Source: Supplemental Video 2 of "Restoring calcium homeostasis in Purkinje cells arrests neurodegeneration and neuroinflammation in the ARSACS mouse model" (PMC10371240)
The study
ARSACS is caused by loss of sacsin, a very large protein abundant in cerebellar Purkinje cells. The authors use Sacs–/– mice and primary cerebellar cultures (Purkinje cells with other neurons and astrocytes) to ask how losing sacsin affects these cells, including their organelles.

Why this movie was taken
It is the representative Sacs–/– recording; Movie 1 is the Sacs+/+ counterpart. Cultures were infected with a lentivirus expressing mtDsRed2, a red fluorescent protein targeted to mitochondria, shown here in greyscale, so bright objects report mitochondria. Purkinje cells were recognised in bright field by size and branching. Dendrites were filmed at 10 days in vitro with a 60x objective, one frame per minute for 30 min (30 frames here). For analysis, images were deconvolved, cropped and rotated so that the dendrite lies horizontally with the soma to the left; the movie appears to follow this layout, but this is not stated. Single panel. The scale bar is unlabelled; it is 20 µm in the related figure, and probably here.

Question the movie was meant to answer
Do mitochondria move along the dendrite of a Purkinje cell lacking sacsin, and if so in which direction and how far?

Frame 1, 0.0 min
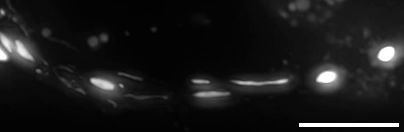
This is a dendrite of a Purkinje cell lacking sacsin, seen only through its mitochondria, because mtDsRed2 is imported into the mitochondrial matrix and leaves the membrane, cytoskeleton and neighbouring cells dark. Dendritic mitochondria supply ATP and buffer calcium for a large synaptic arbor. From other neurons, kinesin and dynein are known to haul them along microtubules through Miro–TRAK adaptors; dendritic microtubules run in both orientations, so either motor could carry cargo either way. Many mitochondria nevertheless stay parked at any moment. Sacsin loss has been linked to disordered neurofilaments and altered mitochondrial networks, so the recording asks whether this transport still works.

At the start, the mitochondria are discontinuous and varied. Mid-dendrite, rods and one elongated mitochondrion, about 11 µm if the bar is 20 µm, lie parallel to the shaft, as expected of organelles aligned with microtubules. Thin, dim threads lie nearer the presumed soma, and compact, very bright ovals sit at intervals, including two distally. The ovals could be swollen mitochondria, tight clusters, or ones heavily loaded with reporter; saturation hides their internal structure. The faint round bodies off the shaft probably belong to other cells or debris. One frame cannot show which mitochondria are mobile, and a gap need not mean a recent fission.

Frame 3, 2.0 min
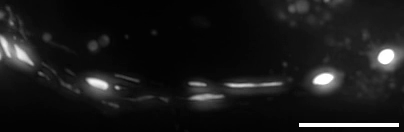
The mitochondria show no clear long-range runs over these two minutes; instead the mid-dendritic population slips together toward the presumed soma. The rods and the more proximal of the two distal ovals shift by roughly 0.6-1.1 µm, and the elongated mitochondrion by about 1.5 µm (if the bar is 20 µm), mostly in the second minute. Bodies off the shaft hardly share this axial displacement, so simple stage drift is unlikely, although they do share much of the sideways shift. The common direction suggests that the shaft or its cytoskeleton is being pulled, carrying parked organelles with it. The slip is not uniform, however: the elongated mitochondrion travels about twice as far as the short rod, and the most distal oval and the tip of a dim thread barely move axially. Separate dynein-driven steps could therefore add to the pull.

The elongated mitochondrion has gained a dim midpoint, which could be a constriction, two organelles abutting or a tilt out of focus. Near the soma, thin mitochondria bend and change their apparent continuity, so they are flexible, but fusion cannot be distinguished from refocusing.

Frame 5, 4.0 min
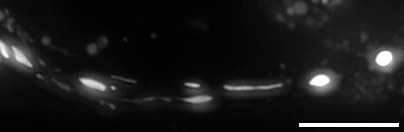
The mid-dendritic mitochondria now move independently, so a uniform pull on the whole shaft no longer explains everything. The spindle-shaped one beneath the short rod moves most: its centre travels about 1.2-1.6 µm toward the presumed soma (if the bar is 20 µm, after subtracting a small drift shared with bodies off the shaft). Its distal end retracts first, leaving it shorter and thicker, and then the whole organelle advances with a thin tail leading. That sequence suggests a flexible mitochondrion recoiling or rotating and then being hauled, perhaps by dynein, or by kinesin on minus-end-out microtubules. Tilt could contribute to the shortening.

The short rod follows by roughly 0.6 µm, whereas the elongated mitochondrion drifts distally and returns, with almost no net travel. It remains one continuous piece, its dim midpoint less distinct, which weakens the case for constriction. The proximal oval and the nearer distal oval creep somaward by less than 1 µm, so slight shaft pulling may persist there; the most distal oval does not move beyond its surroundings. Near the soma, thin threads bend and flicker without resolvable fusion or fission.

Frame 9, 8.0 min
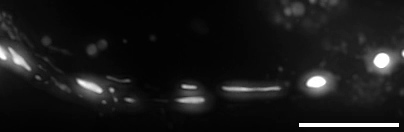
One dim mitochondrion now makes the clearest directed move so far, and it is toward the presumed soma. The thread that lay between the proximal bright oval and the spindle-shaped mitochondrion draws in its distal end: gradually at first, then by roughly 4 µm between 6 and 7 min (if the bar is 20 µm). It becomes a compact rod, about 2 µm long, that stays put at 8 min. Its proximal end shifts much less, so this is mostly shortening toward a leading or anchored end, perhaps dynein pulling against elastic recoil. Tilting, or fission with a piece leaving focus, could also contribute. One-minute sampling would hide brief fast runs.

The spindle follows another ~1 µm somaward; the elongated mitochondrion stays essentially parked. The bright ovals net about half a micrometre or less, but the proximal one lurches about 0.8 µm distally by 5 min and is back by 6 min, so it can be moved briefly in either direction. Small puncta appear beside it, but neither fission nor arrival from another plane can be established. So motility without sacsin persists here, in a minority.

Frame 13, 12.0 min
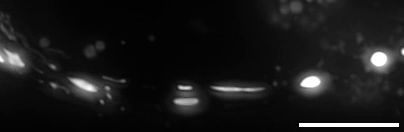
The elongated mitochondrion, parked until now, slides toward the presumed soma: its centre moves about 2.3 µm net over four minutes (if the bar is 20 µm, after subtracting drift), in steps of about 0.9 µm at 8-9, 9-10 and 11-12 min with a pause between. Its distal end retracts about 3.4 µm while its proximal end advances only 1.6 µm, so it shortens from about 11.5 to 10 µm. A pulled front with a recoiling rear would do this; a tip tilting out of focus could mimic part of it. The retreating tip uncovers a faint, nearly still punctum, either a neighbour or a fragment left behind. The next bright oval also creeps about 0.7 µm somaward, so local shaft pulling may contribute; the short rod and most distal oval barely follow.

The proximal bright oval rounds up between 9 and 10 min, from about 5.7 to 4.1 µm long, widening as it does, and re-extends by 12 min, as an elastic or turning organelle would. The dim rod stretches toward the spindle by 9-10 min as a faint, nearly continuous thread, then is short again at 11 min, roughly 2 µm closer to the soma than at 8 min. Extension and recoil thus end in a small net advance. At 12 min it is no longer distinguishable and the spindle has lost its tail; a connection between the two remains unresolved.

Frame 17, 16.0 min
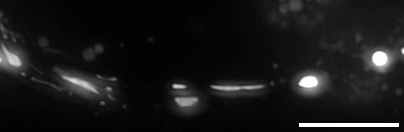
Mitochondrial movement in this dendrite is now bidirectional. Near the presumed soma, a compact mitochondrion becomes worm-shaped by 14 min, then travels distally about 1.2 µm by 15 min (if the bar is 20 µm), against its nearly stationary neighbours, so kinesin or dynein on suitably oriented microtubules is likely. By 16 min it is no longer separate, and the proximal bright oval has a dim extension in its path. Contact, overlap or fusion could explain this, but the oval's bright core also reaches about 1.5 µm somaward and thins, lengthening from about 5 to 6.5 µm, so its own stretching may contribute.

Alongside, a beaded mitochondrion spreads into a thin thread, roughly doubling in apparent length by 15 min and then shortening. A small punctum lines up with its proximal end, but joining and refocusing cannot be told apart.

Farther out, the short rod creeps about 0.8 µm somaward, whereas the elongated mitochondrion has parked again, so its earlier slide was a brief episode rather than a sustained run.

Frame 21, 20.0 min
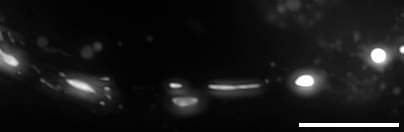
The dendrite's mitochondria mostly remain parked for these four minutes, with the most active reshaping in the crowded region near the presumed soma. The proximal bright oval loses its dim somaward extension by 17-18 min, leaving a small, discrete mitochondrion at that end. This makes lasting fusion with the earlier traveller less likely, although fission, simple separation and refocusing remain possible. The oval's core then shortens by about 1 µm. A thin thread also reaches toward the small body at 17-18 min and has vanished by 20 min, by retraction or loss of focus, while a separate, shorter thread nearer the soma stays visible. The beaded mitochondrion beneath shortens by about 2 µm from its proximal end (if the bar is 20 µm), and a curved one beyond the oval shortens between 18 and 19 min. Motors pulling against elastic, tethered membranes could produce such changes without net transport, but tilt could mimic shortening.

Farther out, the short rod, elongated mitochondrion and next oval creep roughly 0.3-0.4 µm somaward together, while the most distal oval follows only the background drift. This shared movement favours slight local shaft pulling over separate motor-driven runs.

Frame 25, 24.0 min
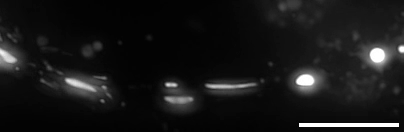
The mid-dendritic mitochondria creep toward the presumed soma by different amounts. The spindle leads (about 1.2 µm, if the bar is 20 µm), followed by the short rod (roughly 0.9 µm) and the elongated mitochondrion (about 0.5 µm), while the next oval barely moves. The spindle's proximal end advances more than its distal end, so it lengthens slightly and thins from 21 min onward. An organelle pulled from its leading end could do this; a change of tilt could too. Steady creep below 1 µm per minute is far slower than typical motor runs in other neurons, suggesting tethered organelles tugged by motors, or uneven shaft deformation. A punctum beside the elongated mitochondrion's distal tip now follows it, which supports some shared pulling and weakens my earlier use of its stillness as a fixed reference.

Near the presumed soma, a bent thread becomes visible again by 23 min and approaches the small mitochondrion at the proximal oval's end; joining is unresolved. A punctum beyond the oval drifts about 0.5 µm distally, against the main trend.

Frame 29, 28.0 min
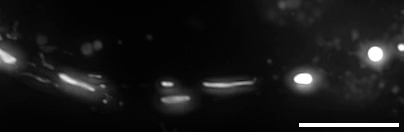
The proximal bright oval stretches toward the presumed soma, lengthening from about 6.5 to 7.7 µm (if the bar is 20 µm). Its somaward end gains roughly 1.3 µm, mostly between 25 and 27 min, while its distal end nets only 0.3 µm, and it becomes thinner and slightly wavy. Motors pulling one end against a tethered rear would produce this; tilt alone explains the directed advance less well.

The small mitochondrion at that end is gone from its place by 26 min, when a bright body lies about 2 µm somaward at the end of the bent thread. It may have jumped there and joined the thread, but the thread already had a bright end nearby at 24 min, so loss from focus or overlap would look the same. The beaded mitochondrion below lengthens by 25 min, and a punctum stands apart from it from 27 min, a candidate fission that refocusing could mimic.

Farther out, the short rod, spindle and elongated mitochondrion creep 0.5-0.8 µm somaward. The two distal ovals shift about 0.4 µm, but bodies off the shaft beside them move roughly 0.2 µm the same way, so pulling on that part of the shaft is weak at most. One punctum beyond the proximal oval again drifts 0.5 µm distally.

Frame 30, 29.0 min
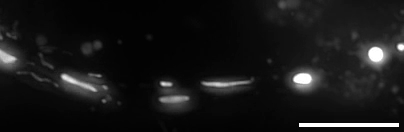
The proximal bright oval slides back distally by about 0.4 µm (if the bar is 20 µm) while keeping its stretched length. Its somaward advance has therefore partly reversed without elastic recoil, so the earlier pull was not sustained. One punctum beyond it also moves distally, but two others edge somaward, which argues against that stretch of shaft moving as one piece. The short rod, spindle and elongated mitochondrion creep another 0.2-0.4 µm somaward.

Near the presumed soma, the beaded mitochondrion becomes a wavy thread whose proximal end shows about 1 µm farther somaward, through extension or refocusing. The punctum at its other end is still separate, keeping fission possible, and the bent thread still looks continuous.

Over the recording, mitochondria lacking sacsin do move here, mostly somaward and in small, intermittent steps, with no resolved long run. Whether sacsin loss changes this requires the Sacs+/+ recordings.

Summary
In dendrites, kinesin and dynein haul mitochondria along microtubules of mixed orientation, while many stay parked near sites that need ATP and calcium buffering. This Sacs–/– dendrite shows mostly slow creep and reshaping. From 0 to 2 min, mid-dendritic mitochondria slip together, unequally, toward the presumed soma. By 4 min the spindle leads. A dim thread shortens by about 4 µm at its distal end between 6 and 7 min, re-extends, and is short again at 11 min, only about 2 µm nearer the soma than at 8 min. The elongated mitochondrion slides about 2.3 µm somaward from 8 to 12 min, its rear retracting more than its front advances, then parks. Near the soma, one mitochondrion travels about 1.2 µm distally between 14 and 15 min. Later, somaward creep continues, while the proximal bright oval repeatedly stretches and shortens. Motors pulling tethered, flexible organelles, plus local deformation of the shaft, would explain this. Fission and fusion remain unproven. Distances assume a 20 µm bar.

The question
Partly. Mitochondria in this dendrite change position, mostly toward the presumed soma. Bodies off the shaft also shift that way, by about 1-1.5 µm near the soma and 2-2.3 µm beside the distal ovals, so the surroundings deform as well as drift. Relative to them, between 0 and 29 min, the spindle and short rod net about 5.5-6 µm, the elongated mitochondrion about 5 µm, the proximal oval 3.5-4 µm, the next bright oval about 2.5 µm and the most distal oval nothing measurable. The clearest individual episodes are the 8-12 min slide and the distal move at 14-15 min. Much of the creep is shared, so active transport cannot be fully separated from shaft movement. No sustained long run is resolved, though one-minute sampling could miss brief ones. Soma direction is assumed. In the Sacs+/+ recording, thin mitochondria overlap almost continuously along the shaft and keep reshaping, also without an obvious long run. One dendrite of each genotype cannot show an effect of sacsin loss; reduced mitochondrial motility has been reported in cultured Sacs knockout motor neurons (PMC8745260).

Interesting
First, somaward displacement is graded: absent at the most distal oval once its surroundings are subtracted, largest at the spindle and short rod, smaller again at the proximal oval. Uneven shaft contraction or cytoskeletal sliding could cause this; the most distal oval may not belong to this shaft. The gradient is fairly certain, its cause is not. Co-imaging a membrane marker and microtubules with photobleached fiducial marks would separate them.

Second, individual mitochondria change length. The proximal oval shortens by about 1.5 µm in one minute at 9-10 min, yet ends longer and thinner; the elongated mitochondrion shortens from about 11.5 to 10 µm as it slides; the short rod goes from about 3.6 to 2.5 µm. Pulling against tethers, relaxation or tilt could contribute. I am moderately sure of the shape changes. Fast z-stacks, with dynein or kinesin inhibited, would test this.

Third, compact, very bright ovals coexist with thin, dim threads. The Sacs+/+ recording shows no comparable saturated ovals, though display scaling, expression level and cell health could differ. Ovals could be swollen mitochondria, clusters or organelles with more reporter. The contrast is clear, its link to sacsin uncertain. Unsaturated super-resolution or correlative electron microscopy, with a membrane-potential dye, in many cells of both genotypes would help.

